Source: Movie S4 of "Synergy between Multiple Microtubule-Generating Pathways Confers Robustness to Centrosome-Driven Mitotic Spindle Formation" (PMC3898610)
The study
The authors film mitosis in living Drosophila syncytial embryos, where many spindles form at the same time in a common cytoplasm, and disturb different sources of microtubules using mutants, injected antibodies and cold treatment.

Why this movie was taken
To look at mitosis in two mutants without cold treatment. Left, labelled d-tpx2: a cycle 11 embryo with the null mutation mei-38[1]. Right, labelled d-hurp: a cycle 12 embryo with the hypomorphic mutation mars[P]. Each gene is the fly homolog of a human spindle assembly factor (TPX2, HURP). No wild-type control is shown, and the two embryos are in different cycles. Both express EB1-GFP (shown in grey), which marks growing microtubule plus ends. DNA is not labelled. Spinning disc confocal, five slices per stack, 22°C. Each panel is 58.80 µm wide. The printed clock, apparently minutes:seconds, runs from 00:00 to 04:08; it is in the left panel, and the paper does not say whether it also applies to the right.

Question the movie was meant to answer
How do spindles form in each mutant, and what are their shape and size?

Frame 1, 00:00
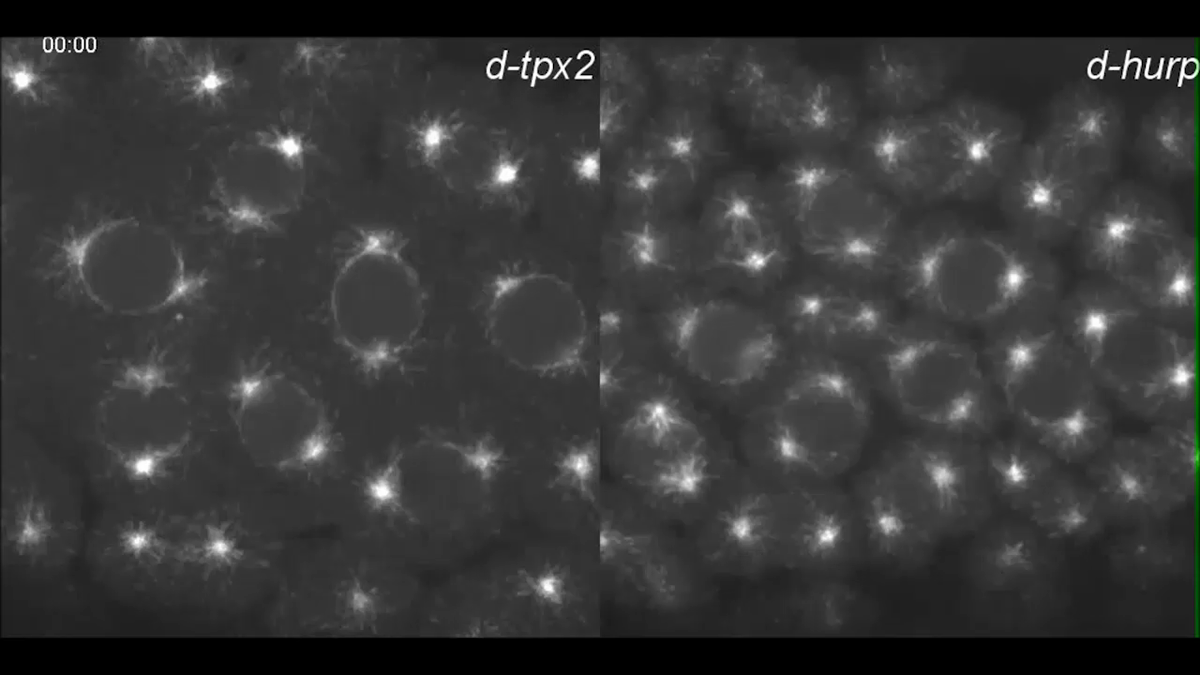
These syncytial embryos hold many nuclei in one cytoplasm, each flanked by a pair of centrosomes that nucleate microtubules. EB1-GFP binds growing plus ends, so it reports where microtubules are polymerising rather than total polymer. In fly embryos, the nuclear envelope opens near the poles as mitosis begins and remains partly in place around the spindle. Centrosomal microtubules then reach the chromosomes, while others form near chromatin or branch from existing microtubules through augmin. In other systems TPX2 promotes microtubule nucleation, and HURP stabilises kinetochore fibres and supports assembly around chromatin. The test is whether embryos lacking d-TPX2, or with reduced d-HURP, still build bipolar spindles of normal shape and size when centrosomes are active.

Most nuclei in both embryos appear to be in prophase. The centrosomes have already separated to roughly opposite sides of most nuclei and carry robust asters, so neither mutation has blocked centrosomal nucleation or separation. Growing microtubules curve along the nuclear surface, but most round interiors are smooth and lack filaments, so the envelope probably still keeps microtubules out. One d-hurp nucleus is ahead: tufts from both of its centrosomes already reach inward, so its envelope has probably begun to open. A neighbour shows haze inside the rim near one centrosome, perhaps early opening or out-of-focus aster. A few d-hurp centrosome pairs only about 5–6 µm apart have no clear round nucleus between them. Nuclei are more crowded in d-hurp, as expected one cycle later, so size differences cannot simply be credited to genotype.

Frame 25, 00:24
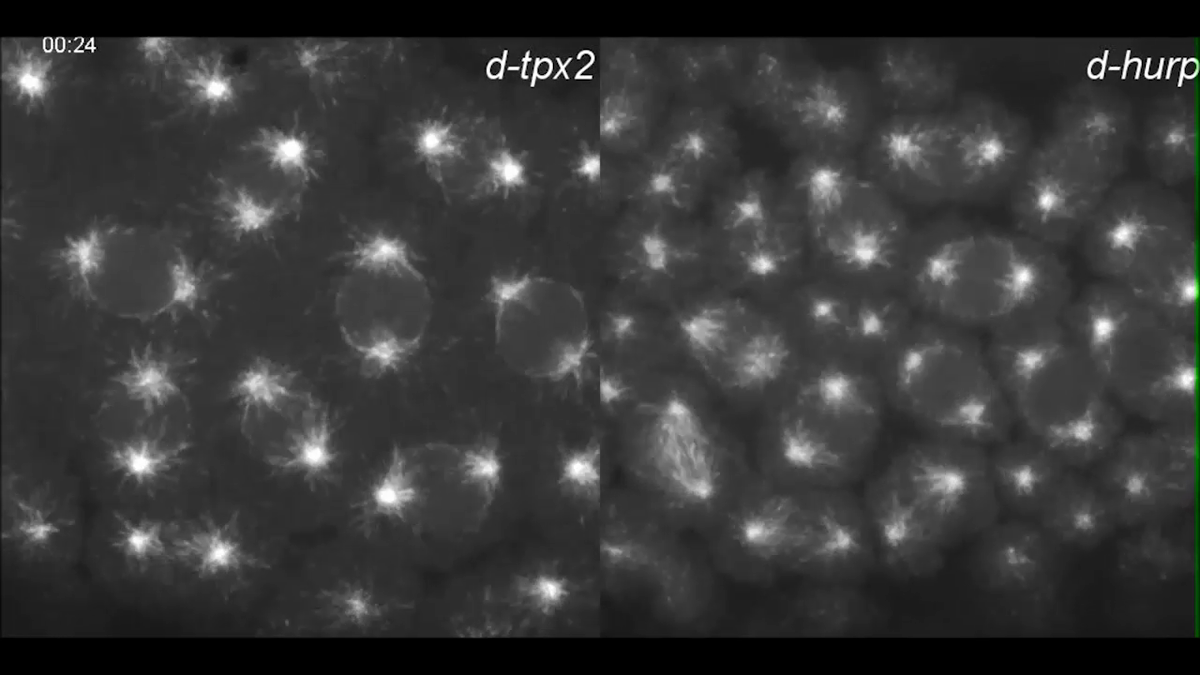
The d-hurp embryo is turning its nuclei into spindles one at a time. In the leading nucleus, growing microtubules cross the interior within the first few printed seconds, then gather into a narrowing bipolar array focused on the two centrosomes. The envelope has probably opened at the poles, admitting centrosomal microtubules, although EB1-GFP alone cannot tell these from microtubules born near chromatin or by augmin branching. Reduced d-HURP therefore does not prevent a bipolar array from forming. The neighbour with inner haze now has tufts pointing inward from both poles, which favours early opening over out-of-focus aster. Two fainter nuclei near the embryo's edge are also gaining inward fans.

Several other d-hurp nuclei, and those of d-tpx2, still have clear interiors. In d-tpx2 the asters become brighter and denser, probably because maturing centrosomes nucleate more, so microtubule growth increases without d-TPX2. The d-hurp lead may reflect only staging or local mitotic timing.

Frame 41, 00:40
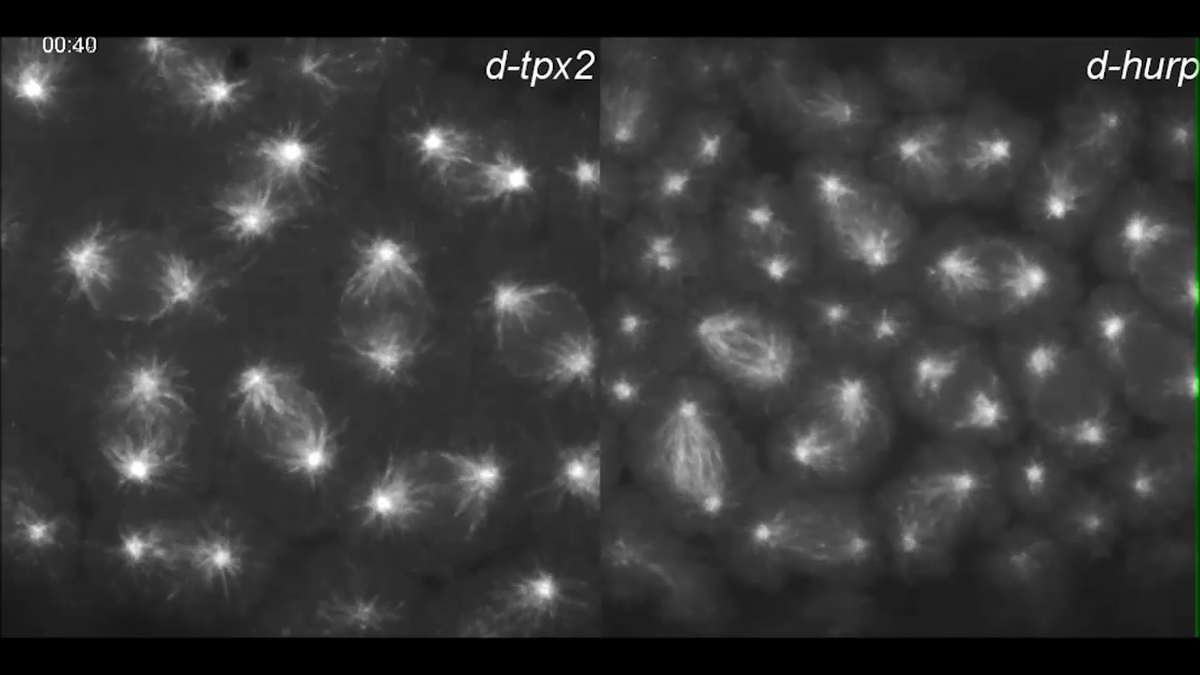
The d-tpx2 embryo now begins the same conversion, so its earlier lag was at least partly staging rather than an inability to start spindles. Growing microtubules enter one nucleus by about 00:28, and several others follow by 00:40. Both centrosomes send fans inward, and the most advanced nucleus narrows into a bipolar, filament-rich array. Nuclei near the embryo's other side keep mostly clear centres, so entry is staggered here too.

In d-hurp, the nucleus with inward tufts gains pole-to-pole filaments by about 00:32, then compacts into a spindle of thick bundles around a dim core, where chromosomes probably lie. Others begin filling while some stay clear.

In both mutants the signal advances from the poles rather than appearing first in the nuclear centre, which suggests that centrosomal microtubules lead once the envelope opens there. Augmin branching could amplify them, and weaker growth near chromatin could be hidden. Neither defect visibly blocks this step, but final size and shape cannot yet be judged.

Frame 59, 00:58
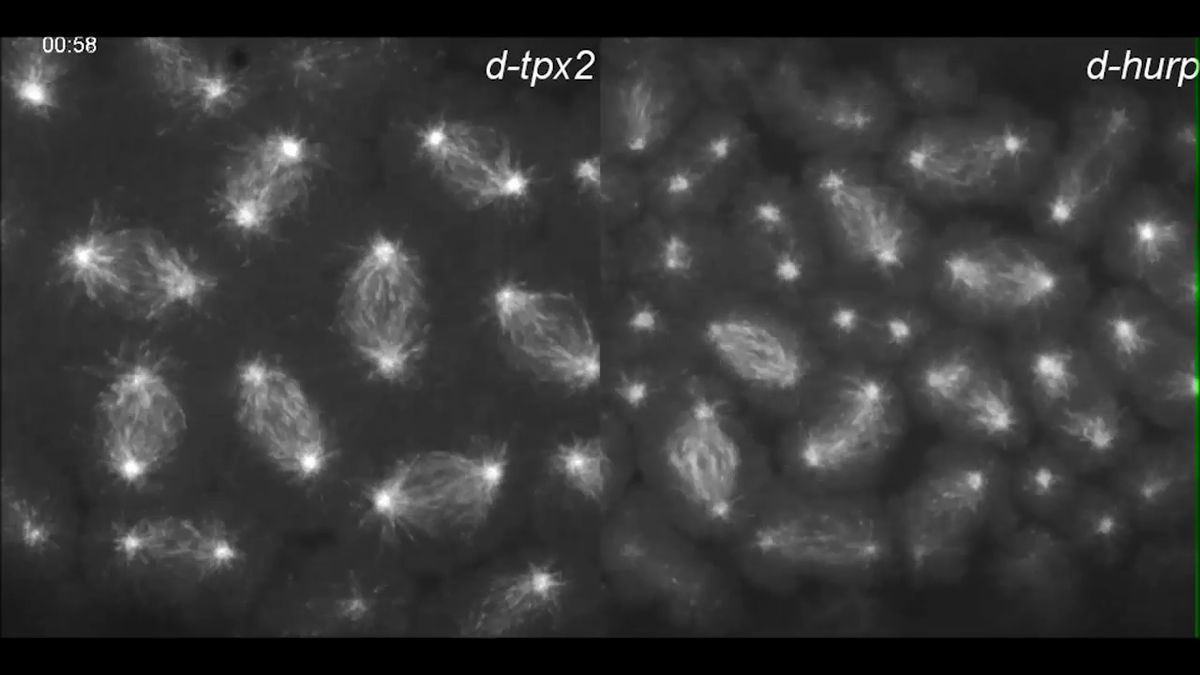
Nearly all in-focus d-tpx2 nuclei have now become bipolar spindles, so a null for d-TPX2 neither blocks the fill nor confines it to a few nuclei. Nuclei with clear centres at 00:40 receive fans from both centrosomes. These meet at different times, by about 00:48 to 00:52 in some and only around 00:58 in the slowest, and become filaments spanning broad ovals. The outward asters thin meanwhile, probably because growth is concentrating inside, where polymer can branch and be stabilised near chromatin.

In d-hurp, conversion remains staggered: some nuclei are just gaining inward tufts. In one the filaments join as a bowed band along one side, probably because its centrosomes are not diametrically opposite. The leading spindle's body rounds up and its upper centrosome now sits beyond a narrow neck, which could reflect weaker coupling to the spindle or simply tilt. In the compact spindle, filaments now cross the dim core, leaving narrow gaps, so that core was partly incomplete filling rather than chromosomes alone.

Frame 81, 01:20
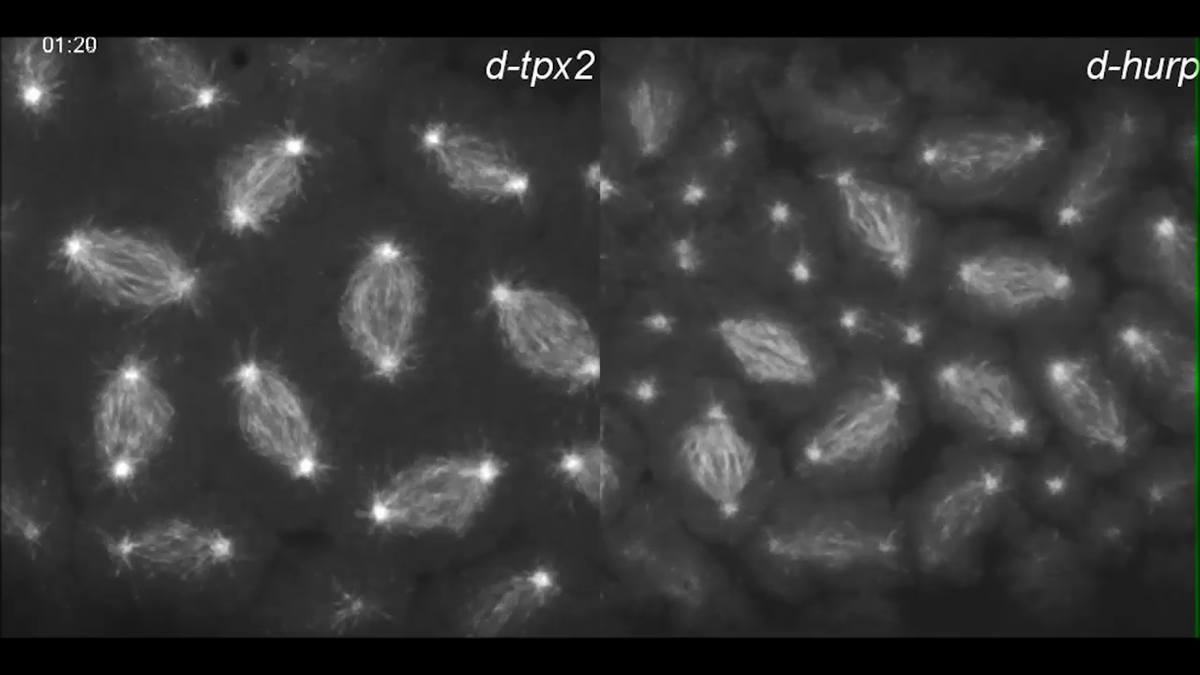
The d-tpx2 spindles are consolidating as in prometaphase: meshworks of growing microtubules sort into more parallel pole-to-pole bundles, while outward asters thin further. Most pole-to-pole distances change little, so this is mainly reorganisation inside arrays already built, probably through motors, crosslinkers and chromosome attachment. The null therefore permits dense bipolar spindles.

In d-hurp, the late nucleus with separate polar tufts joins them by about 01:08 and is spindle-shaped by 01:20. The bowed band straightens and fills out, and a neighbour resolves into thick bundles with dark gaps, perhaps where chromosomes lie. The leading spindle now has centrosomes beyond narrow necks at both ends, and the compact one has blunt ends without obvious centrosomes in focus. Other work on mars null embryos reports centrosomes dissociating from spindles and nuclear envelopes (PMC3617137), but tilt could also explain this. Several close centrosome pairs, seen since the start, still lack a spindle between them; they may be detached centrosomes or mark nuclei out of plane.

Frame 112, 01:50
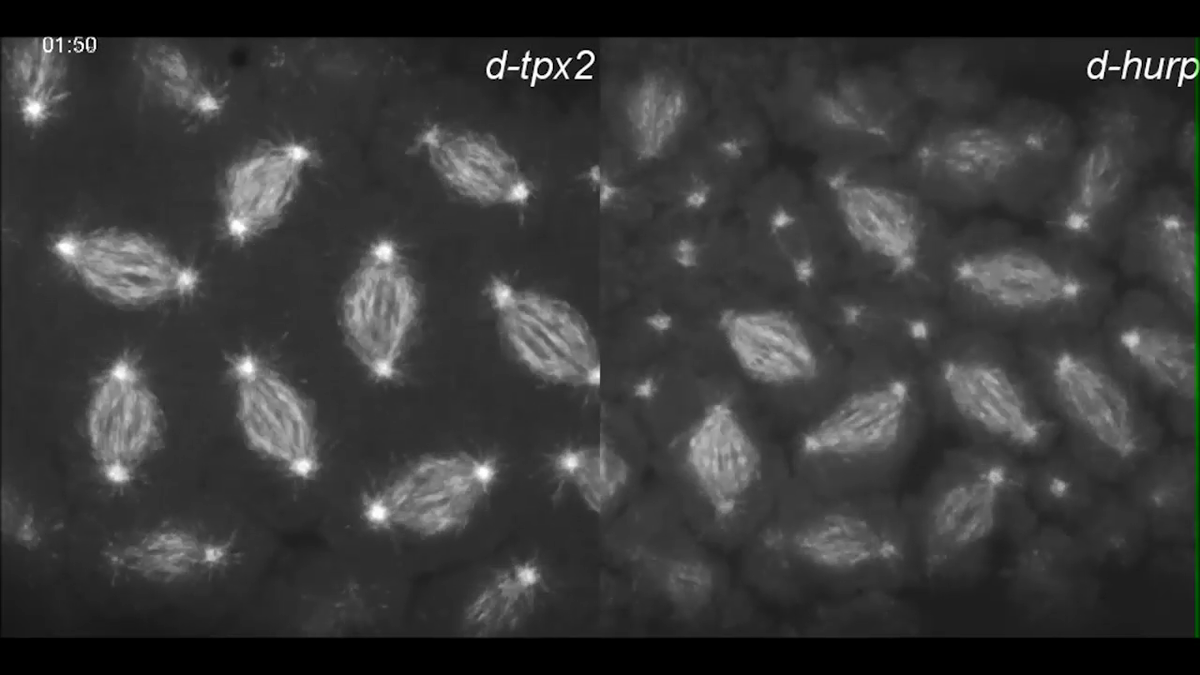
The spindles are approaching a metaphase-like steady state, in which motors and crosslinkers probably balance outward and inward forces while plus ends keep growing. In d-tpx2, pole-to-pole distances gain only a few percent and lie near 10–12 µm. Bundles become more parallel with clearer dark gaps, probably chromosomes, and most in-focus centrosomes stay tightly seated at the tips. Spindle maintenance therefore also proceeds without d-TPX2, though without a wild type its size cannot be called normal.

In d-hurp, EB1-GFP fills the spindle bodies more densely and centrosomes are still moving apart, from about 9.5 to 10 µm on average, with the late-formed spindles gaining most. Outward sliding thus still slightly exceeds inward force there. One faint spindle's body contracts to a central mass by 01:50, leaving both centrosomes beyond it, and another near the edge also shortens. Weak pole coupling or a focus shift could explain this.

The close centrosome pairs remain spindle-less; one is joined only by thin arcs around an empty centre. This makes late nuclei less likely. These centrosomes may have been left at the surface after nuclei sank inward, as happens in other damaged fly embryos, or may have dissociated from their nuclei, as reported in mars null embryos.

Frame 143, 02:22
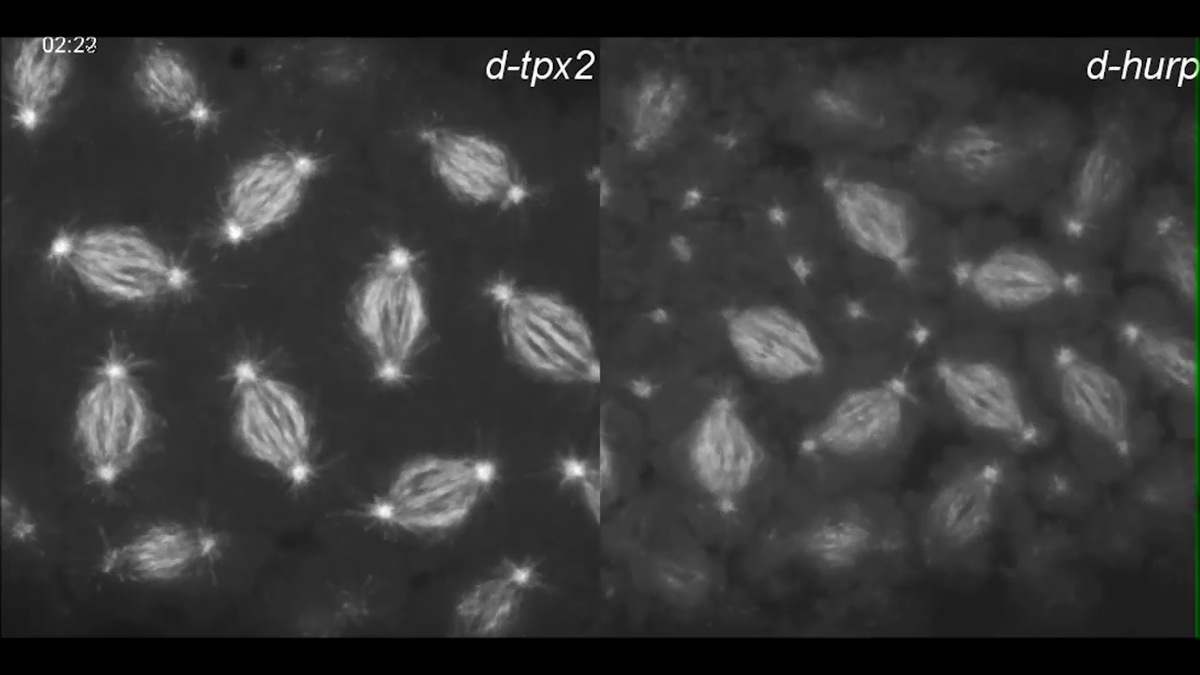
The spindles are holding a metaphase-like steady state. In d-tpx2, the bodies keep nearly the same length and width, and no spindle shows anaphase elongation or a cleared midzone. Within that fixed outline, growing microtubules keep rearranging: bundles shift between moments, and dark lengthwise gaps stay prominent, consistent with dynamic polymer at balanced forces. Rays of growing microtubules extend outward from several poles by 02:22, so asters persist and may be regrowing slightly. Losing d-TPX2 has not made these spindles collapse or lose their in-focus centrosomes.

In d-hurp, most central spindles also hold their length, but one with both centrosomes in view now has a more compact body and clearer gaps to each pole. Weak coupling remains possible. Spindles near the edges fade and lose visible poles, more likely by leaving focus than by disassembling. The close centrosome pairs still build no spindle, and the thin arcs around one empty centre have disappeared, further supporting centrosomes separated from their nuclei.

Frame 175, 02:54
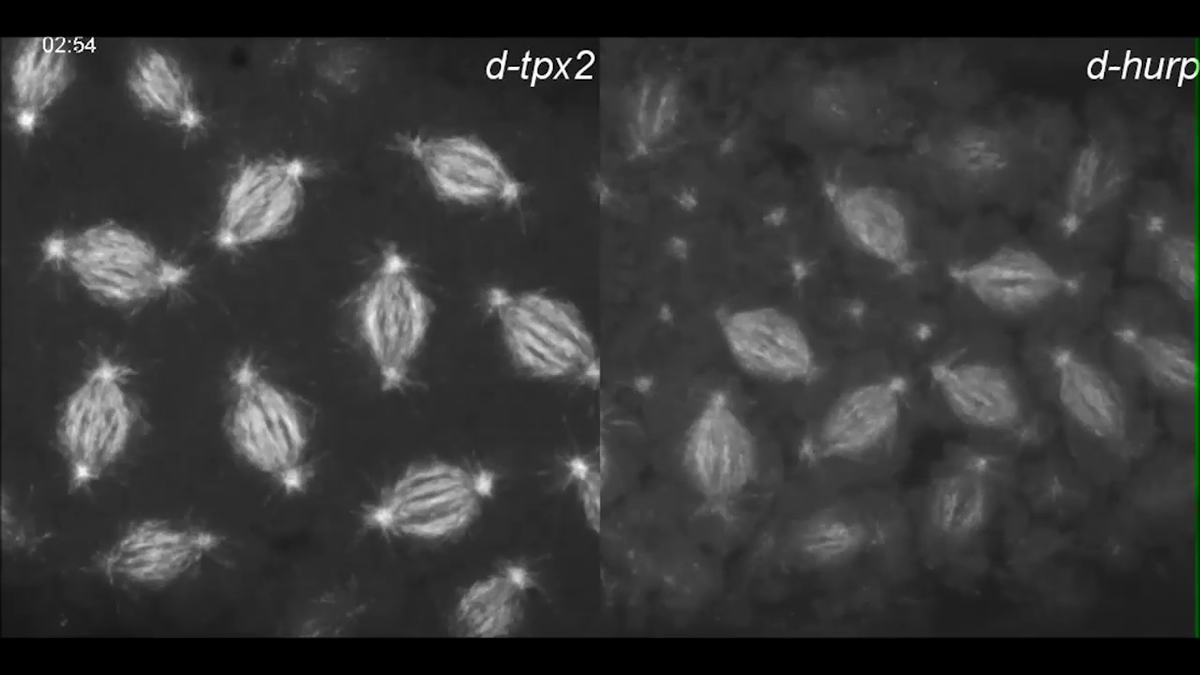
Both embryos remain in a metaphase-like state, but microtubule growth at the poles is being remodelled. In d-tpx2, lengths barely change and no anaphase elongation or midzone appears, although one spindle tilts slightly while keeping its length. At some poles the compact centrosomal focus dims and loosens into a ragged tuft of rays, while others stay compact and the spindle bodies stay bright, so bleaching alone is unlikely. Probably the pericentriolar material is loosening or nucleation is shifting as anaphase nears; a focus change could contribute. The poles still converge, so the null spindles hold together through this change.

In d-hurp, the first spindle to have formed shows the same remodelling: by 02:54 its lower centrosome opens from a compact focus into outward rays. Centrosomal signal also weakens on several other spindles and in the spindle-less pairs, though the whole panel dims, making biology harder to separate from bleaching or focus. The compact-bodied spindle now tapers through thin fibres toward both centrosomes, with its length nearly unchanged. Its earlier gaps were therefore not lasting, which weakens the case for centrosome detachment there. The surface pairs still build no spindle.

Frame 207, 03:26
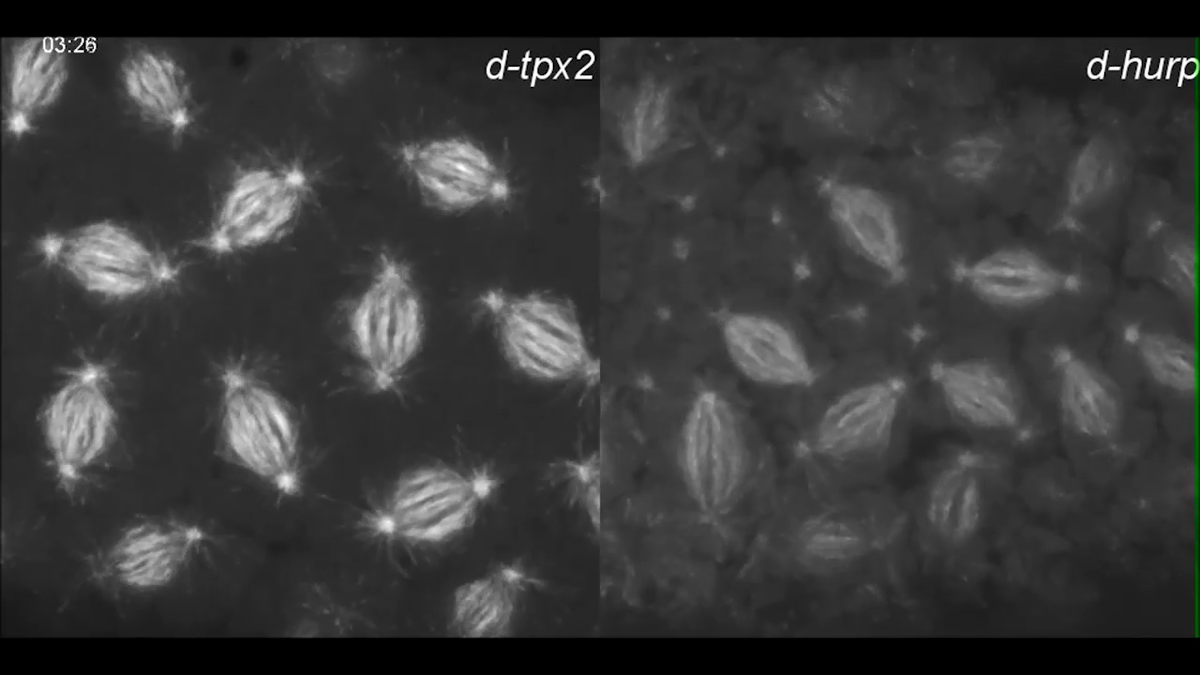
Most spindles are still waiting in a metaphase-like state, but the d-hurp spindle that formed first is beginning to lengthen. Its poles move from about 10.5 to nearly 12 µm apart by 03:26, and its bundles straighten into parallel fibres around dark gaps. It entered mitosis first, so this is probably the start of anaphase elongation, although tilt could contribute and no midzone clears. Several other d-hurp bodies become narrower and more tapered at nearly constant length, as bundles probably sort around the chromosomes. Reduced d-HURP therefore still permits mostly pole-focused spindles, though centrosomes on a few remain slightly beyond the body. The spindle-less centrosomes fade further without assembling spindles, but the whole panel also dims.

In d-tpx2, lengths hold or shorten by a few percent, close to the measurement error, so forces across the null spindles remain near balance. At several poles, growing microtubules now radiate outward as longer, more distinct rays from loose tufts. This continues the polar remodelling already under way and probably reflects changing centrosomal nucleation or longer astral growth before anaphase. Dark lengthwise gaps persist between bundles, and the in-focus centrosomes stay attached.

